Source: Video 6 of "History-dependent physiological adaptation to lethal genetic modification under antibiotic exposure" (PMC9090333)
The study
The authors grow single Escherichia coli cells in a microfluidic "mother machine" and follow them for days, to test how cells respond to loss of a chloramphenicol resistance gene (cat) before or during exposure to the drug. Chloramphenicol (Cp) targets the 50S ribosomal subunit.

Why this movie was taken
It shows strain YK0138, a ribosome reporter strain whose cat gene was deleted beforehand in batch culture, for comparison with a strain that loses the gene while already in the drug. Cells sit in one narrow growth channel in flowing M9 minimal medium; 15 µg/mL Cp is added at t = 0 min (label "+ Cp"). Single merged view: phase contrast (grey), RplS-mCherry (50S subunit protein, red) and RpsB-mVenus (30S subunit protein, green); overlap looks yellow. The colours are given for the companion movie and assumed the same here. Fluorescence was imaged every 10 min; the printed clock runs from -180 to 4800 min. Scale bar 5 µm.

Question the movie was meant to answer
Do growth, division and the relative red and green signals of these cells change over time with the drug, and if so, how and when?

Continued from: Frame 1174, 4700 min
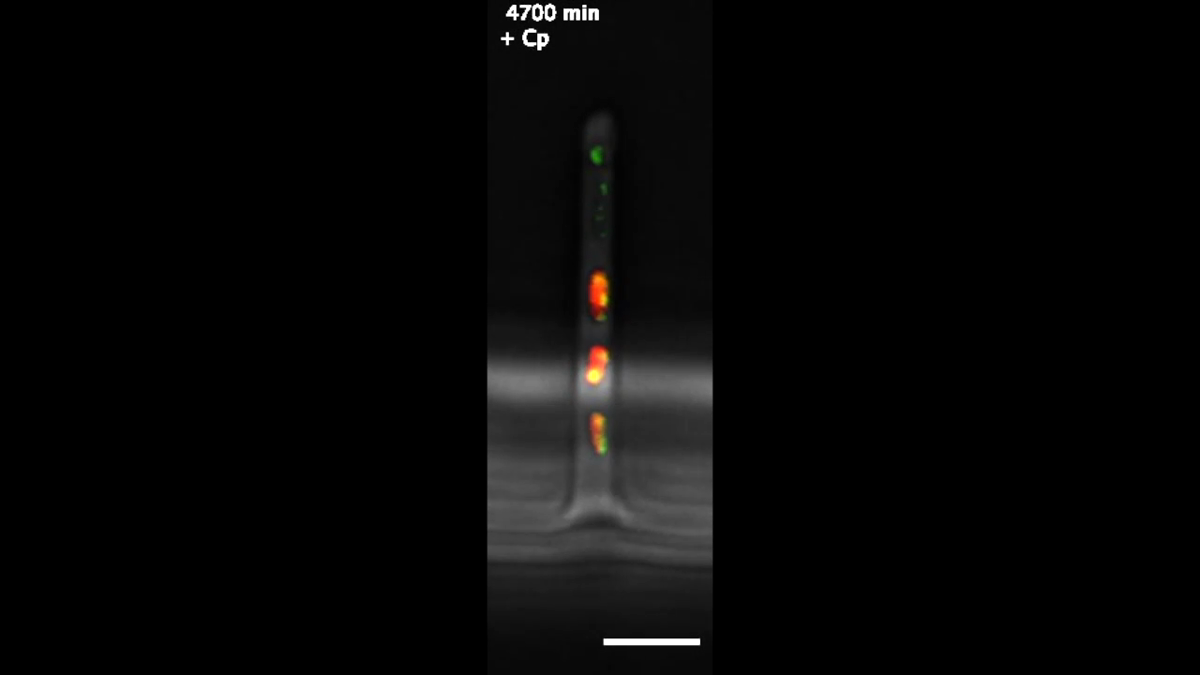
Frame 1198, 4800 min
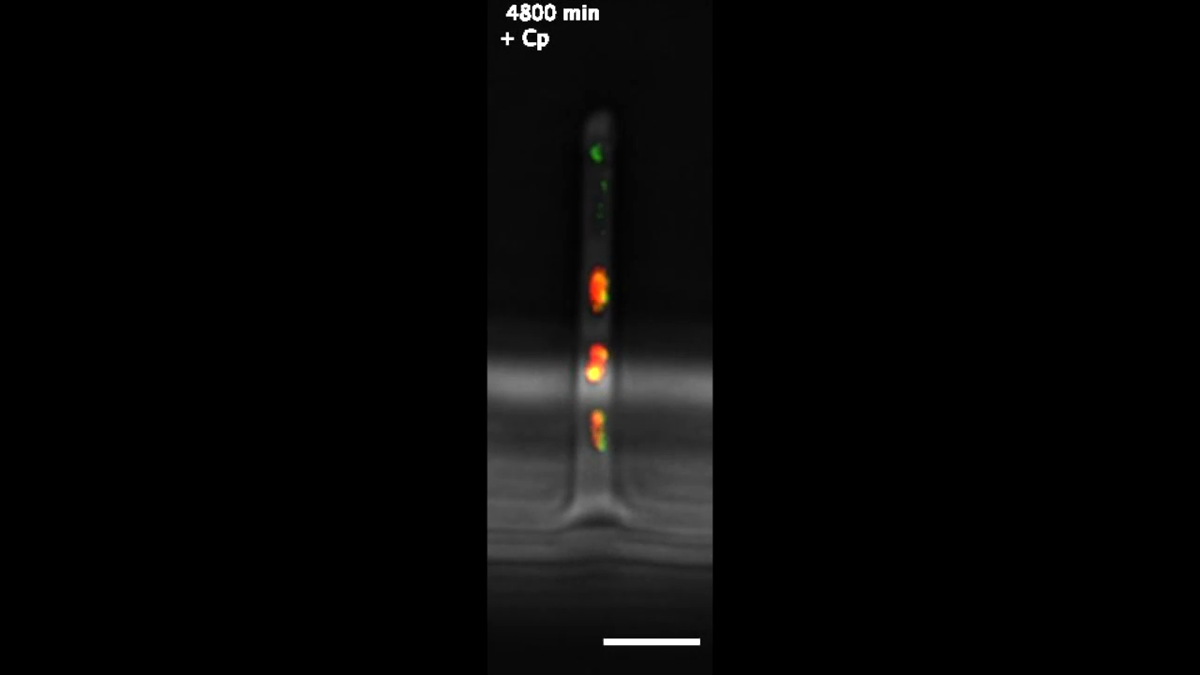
The three remaining cells end the movie still arrested after 80 h of chloramphenicol, with no growth, division or loss. Only the second cell changes: a dim patch at its mouth-facing end persists until 4780 min, then the end becomes blunter and the filled length drops from about 2.6 µm at 4780 min to 2.5 at 4790 and 2.3 at 4800. Its cytoplasm may be contracting further from that pole. The stepwise change over 20 min argues against a single bad image but cannot exclude a tilt or focus change, and its bright body gives no sign of the leak that killed the mother.

The third cell's bright end again moves with the cell in a slight field drift, keeping its brightness, which favours clustered reporter. The mother's remnants regain no RplS-mCherry.

Overall, these cells lost growth and division within hours, became RplS-mCherry-weighted, and never visibly restored that balance. Without *cat*, they probably could not clear the drug and escape its block on translation.

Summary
*E. coli* grows by using paired 30S and 50S ribosomal subunits to make protein, and chloramphenicol blocks the 50S catalytic centre. Without *cat*, these cells probably could not inactivate the drug. Before 0 min, the mother divided about every 45 min and the file lost daughters through the channel mouth, with both reporters overlapping. Growth continued at a similar pace for the first two hours in drug, crowding the channel by 100 min, then slowed steadily and almost stopped by about 400 min. The balance moved toward RplS-mCherry from about 130–150 min and markedly by 420 min, when six cells persisted without dividing. Flow removed cells until four remained by 950 min. These never divided; the mother elongated by a trickle until about 1700 min, and gaps opened between cells, probably by passive displacement. From about 1800 min their reporter-filled bodies shortened. The mother dimmed abruptly from about 3880 min and her body lost essentially all RplS-mCherry by 3980 min, so she very probably died. Three cells retained signal to the end, arrested but of unknown viability.

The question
Yes. Growth and division continue for the first hours, then fade between about 190 and 400 min, and the reporter balance shifts from near overlap to RplS-mCherry-weighted without visible recovery. The −180 and 1220 min frames show the contrast; 130–420 min show the shift emerging while growth slows, and 1220–4800 min show no division or restored balance. Both signals contribute: mCherry brightens first, then mVenus fades by about half. Between losses, total mVenus hardly rises while total mCherry keeps pace with cell area up to about 320 min, which suggests that 30S reporter stops accumulating before 50S reporter does. mCherry reaches the display ceiling, so the true shift may be larger, and the movie cannot separate synthesis from mCherry maturation or mVenus bleaching. A companion movie of cells losing *cat* during exposure shows a similar early shift that later reverses as growth returns, but one channel of each cannot show how common either outcome is.

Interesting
First, one cell died while its neighbours persisted. The mother's dimming from about 3880 min and loss of RplS-mCherry by 3980 min suggest envelope failure (fairly confident), perhaps from cell-specific damage. Propidium iodide, followed by drug washout, would test permeability and recovery across many channels.

Second, mVenus signal gathered in a patch at her closed-end pole from about 3400 min, before she dimmed, and outlasted her RplS-mCherry to 4800 min. Its rise while her body's mVenus fell favours aggregated reporter over loss of mCherry (moderately confident), though autofluorescence is possible. An untagged strain, an IbpA aggregate marker and separate channels would distinguish them. The second cell's side spot and the third cell's bright end, which moves with the cell, may also be clustered protein; FRAP would test their mobility.

Third, arrested cells contracted: the mother's filled length fell from about 6.8 to 5.7 µm between 1730 and 3600 min, more than half of it within about 80 min near 1800 min. Water loss or degradation could draw cytoplasm from the poles (moderately confident), and a mother cell in a companion phase-contrast movie withdraws similarly, but tilted, dim or defocused ends could mimic this. The outermost cell's faded end did return, as tilt would predict. Membrane dye, an inert cytoplasmic marker and protease mutants would test it.

